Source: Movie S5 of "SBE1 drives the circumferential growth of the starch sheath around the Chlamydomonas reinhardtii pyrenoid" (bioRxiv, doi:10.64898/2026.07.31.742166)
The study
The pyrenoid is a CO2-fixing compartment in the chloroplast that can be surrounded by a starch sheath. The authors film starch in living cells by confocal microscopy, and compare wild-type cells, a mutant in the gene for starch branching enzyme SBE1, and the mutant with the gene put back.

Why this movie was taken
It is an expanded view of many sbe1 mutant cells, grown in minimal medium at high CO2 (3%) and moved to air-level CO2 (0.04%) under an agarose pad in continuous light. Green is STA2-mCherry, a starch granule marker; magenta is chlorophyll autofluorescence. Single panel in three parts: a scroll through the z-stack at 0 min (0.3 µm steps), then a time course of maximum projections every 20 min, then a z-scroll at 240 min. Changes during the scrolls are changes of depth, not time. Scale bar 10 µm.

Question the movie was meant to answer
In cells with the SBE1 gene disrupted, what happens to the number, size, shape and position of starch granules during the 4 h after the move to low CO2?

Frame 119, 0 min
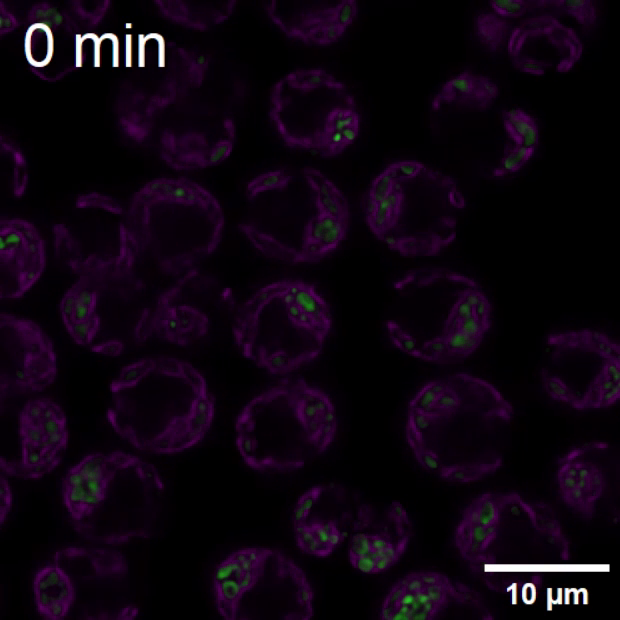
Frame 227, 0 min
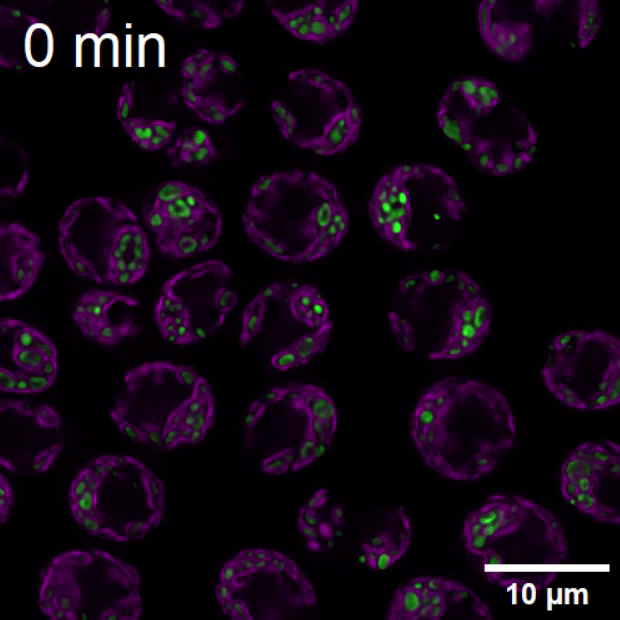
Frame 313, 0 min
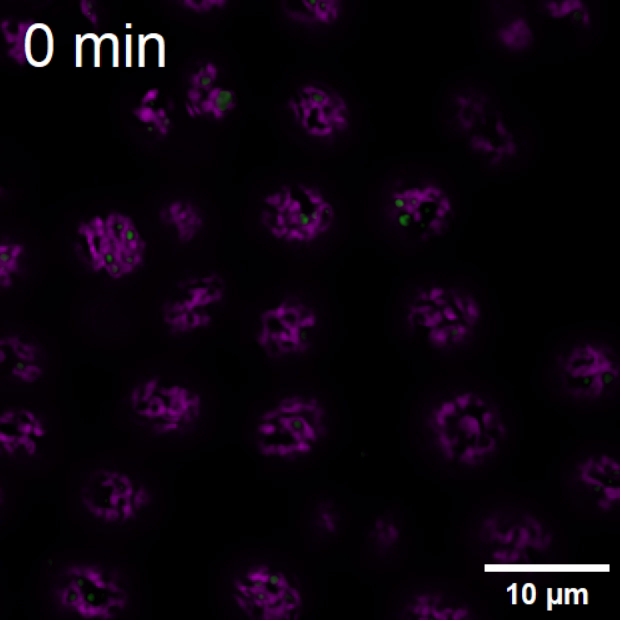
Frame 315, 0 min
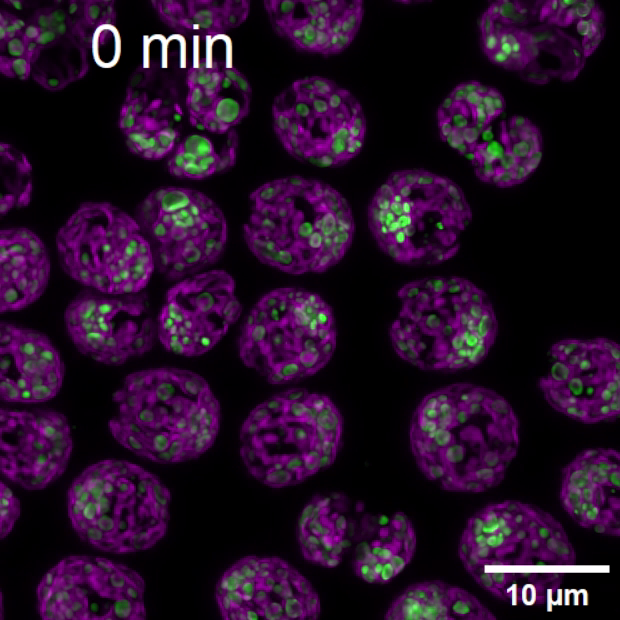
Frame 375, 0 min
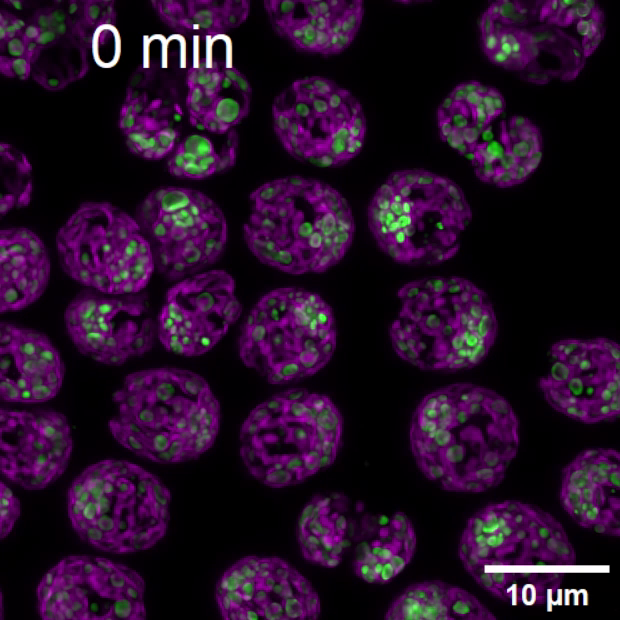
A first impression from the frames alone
Existing rounded grains become a knobbly shell around a wider dark centre, without a new set of plates. At 0 min the sbe1 grains form gapped, bead-like rings. At 240 min many cells show a fuller, lobed ring around a larger chlorophyll-poor centre, estimated in the notes at about 0.9 to 1.3 µm where rings are clear. Many grains can be followed through the projections, with no broad wave of new ones. Pre-existing grains therefore appear to be reused as the wall of the compartment, perhaps pushed outward by a pyrenoid that grows or rounds up while they enlarge and abut. This would separate starch positioning, largely intact, from plate shaping, which is defective. The pyrenoid has no marker, and a different cutting plane or rotation could exaggerate the widening.

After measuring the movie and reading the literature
Mutant starch beads end up ringing wider centre
In one film of algal cells lacking a starch-branching enzyme, the dark centre bordered by round starch grains was wider four hours after CO2 was lowered in all 21 cells measured, which may reflect normal growth of the carbon-fixing compartment, although that compartment itself was not labelled.

What cannot be tested comes first. No film labels the pyrenoid matrix, none keeps sbe1 cells at high CO2, and depth stacks exist only at 0 and 240 min. Why the centre opens is therefore inference.

What is seen: after the move from 3% CO2 to air, the dark space bordered by starch at the chloroplast base widened in 21 of 21 sbe1 cells of one movie, from 0.43 to 0.57 µm in radius, with every plane searched in the same way. Other settings gave 17 to 21 of 21. Blurring only the late stack left 19 to 20 of 21, and the far side of the same cells had no comparable change. The brightest part of the wall lay further out in 21 of 21 cells. The number of planes with a hole rose in only 14 of 21. Cell size grew too little to explain this.

Reuse of grains is partly shown. Individual grains can be named in both stacks of one cell and persist in several projections. Across 12 cells, 3D matching beat mismatched cells by a modest margin, 0.68 to 0.53.

Several parts of the first reading failed or weakened. Grains did not measurably enlarge. At least 3 of 21 cells gained thin, near-continuous wall stretches. Matched inner grains moved outward by only 0.07 µm, below one pixel, 46 of 76 of them; outer grains moved almost as much, and in the clearest cell the shift was about zero. That the pyrenoid pushes grains outward is not shown.

At 240 min the sbe1 centre matches wild type in radius (0.57 µm in both), but its wall is more beaded, with variation round the ring 0.43 against 0.13. Widening in wild type was 9 of 13 and not significant, perhaps because crowded early grains leave chance gaps.

The best explanation, at about even odds, is ordinary pyrenoid growth: matrix diameter is reported to rise from one hour after this shift in wild type (PMC13370406), the source's Fig. 1A cartoon draws a larger pyrenoid in air, and its Fig. S3 shows matrix between rounded sbe1 grains at 4 h. Loss or rearrangement of inner starch is a serious rival.

The paper already states that sbe1 grains pre-exist, stay rounded, and that starch placement and shaping can be uncoupled. What is left is modest: a measured opening of the centre in sbe1, which I did not find reported in the passages read. A Rubisco or EPYC1 marker with a 3% CO2 control would decide the cause.

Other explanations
1) Inner or interstitial starch is lost, or grains reshape and rearrange, opening the centre with little or no matrix growth: about 33%. For: small grain shifts and cluster scale near 1.0, wall slightly thinner (0.58 to 0.52 µm). Against: wall peak outward in 21/21, though losing inner grains could also produce that.
2) Imaging effect as main cause (Denoise.ai, 3D deconvolution, contrast setting; bleaching, depth, tilt, compressed video): about 12%. Against: blurring the 240-min stack leaves 19-20 of 21, isolated grain width unchanged, far-side control flat, all planes searched. For: processing per time point unknown; lumen-plane counts rose in only 14/21.
3) A wholly new wall replacing old grains: about 3%. Against: recognisable grains persist. New thin segments in at least 3 of 21 cells make it a contributor.
4) Cell growth or flattening alone: about 2%; linear change about 5%.

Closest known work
Nearest: PMC13370406 (opened, a check, passages): wild-type pyrenoid matrix diameter smallest at 3% CO2, rising at 1, 3 and 16 h in air. Same shift, same direction; differs in fixed wild-type cells, no starch imaging, no sbe1. Left as new: the starch-bounded centre widening in sbe1, followed in the same living cells, to the wild-type inner radius.
Source preprint (PMC13484568, read by DOI): pre-existing grains and positioning/shaping split already stated; no lumen measurement found.
PMC13167743 (opened, a check, passages): SAGA1/SAGA2 localise sheath starch; not sbe1.
PMC10823261 (opened, a check, passages): starch round Arabidopsis proto-pyrenoids; no such time course seen.
PMC10264815 (opened, a check, passages): loss of BE1 leaves starch anabolism unaffected in TAP; no pyrenoid time course seen.
PMC10473226 (opened, a check, passages): review; nothing on this in the passages.
PMC8825250, PMC13086578: abstract openings only.

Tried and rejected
Rejected: single-plane choice (all planes searched), threshold choice, sharpness difference, general grain shrinkage and far-side change, cell enlargement as sufficient. Went against the first reader: no grain enlargement, no uniform cluster swelling (scale near 1.0, null biased low at 0.87), grain shift sub-pixel and not specific to inner grains, new thin wall stretches in at least 3 cells, wild-type widening not significant. Limits: 3D matching is permissive (null 0.53); projection tracking lost three of eight cells and those were not used; regions were paired by hand and planes taken from compressed video.

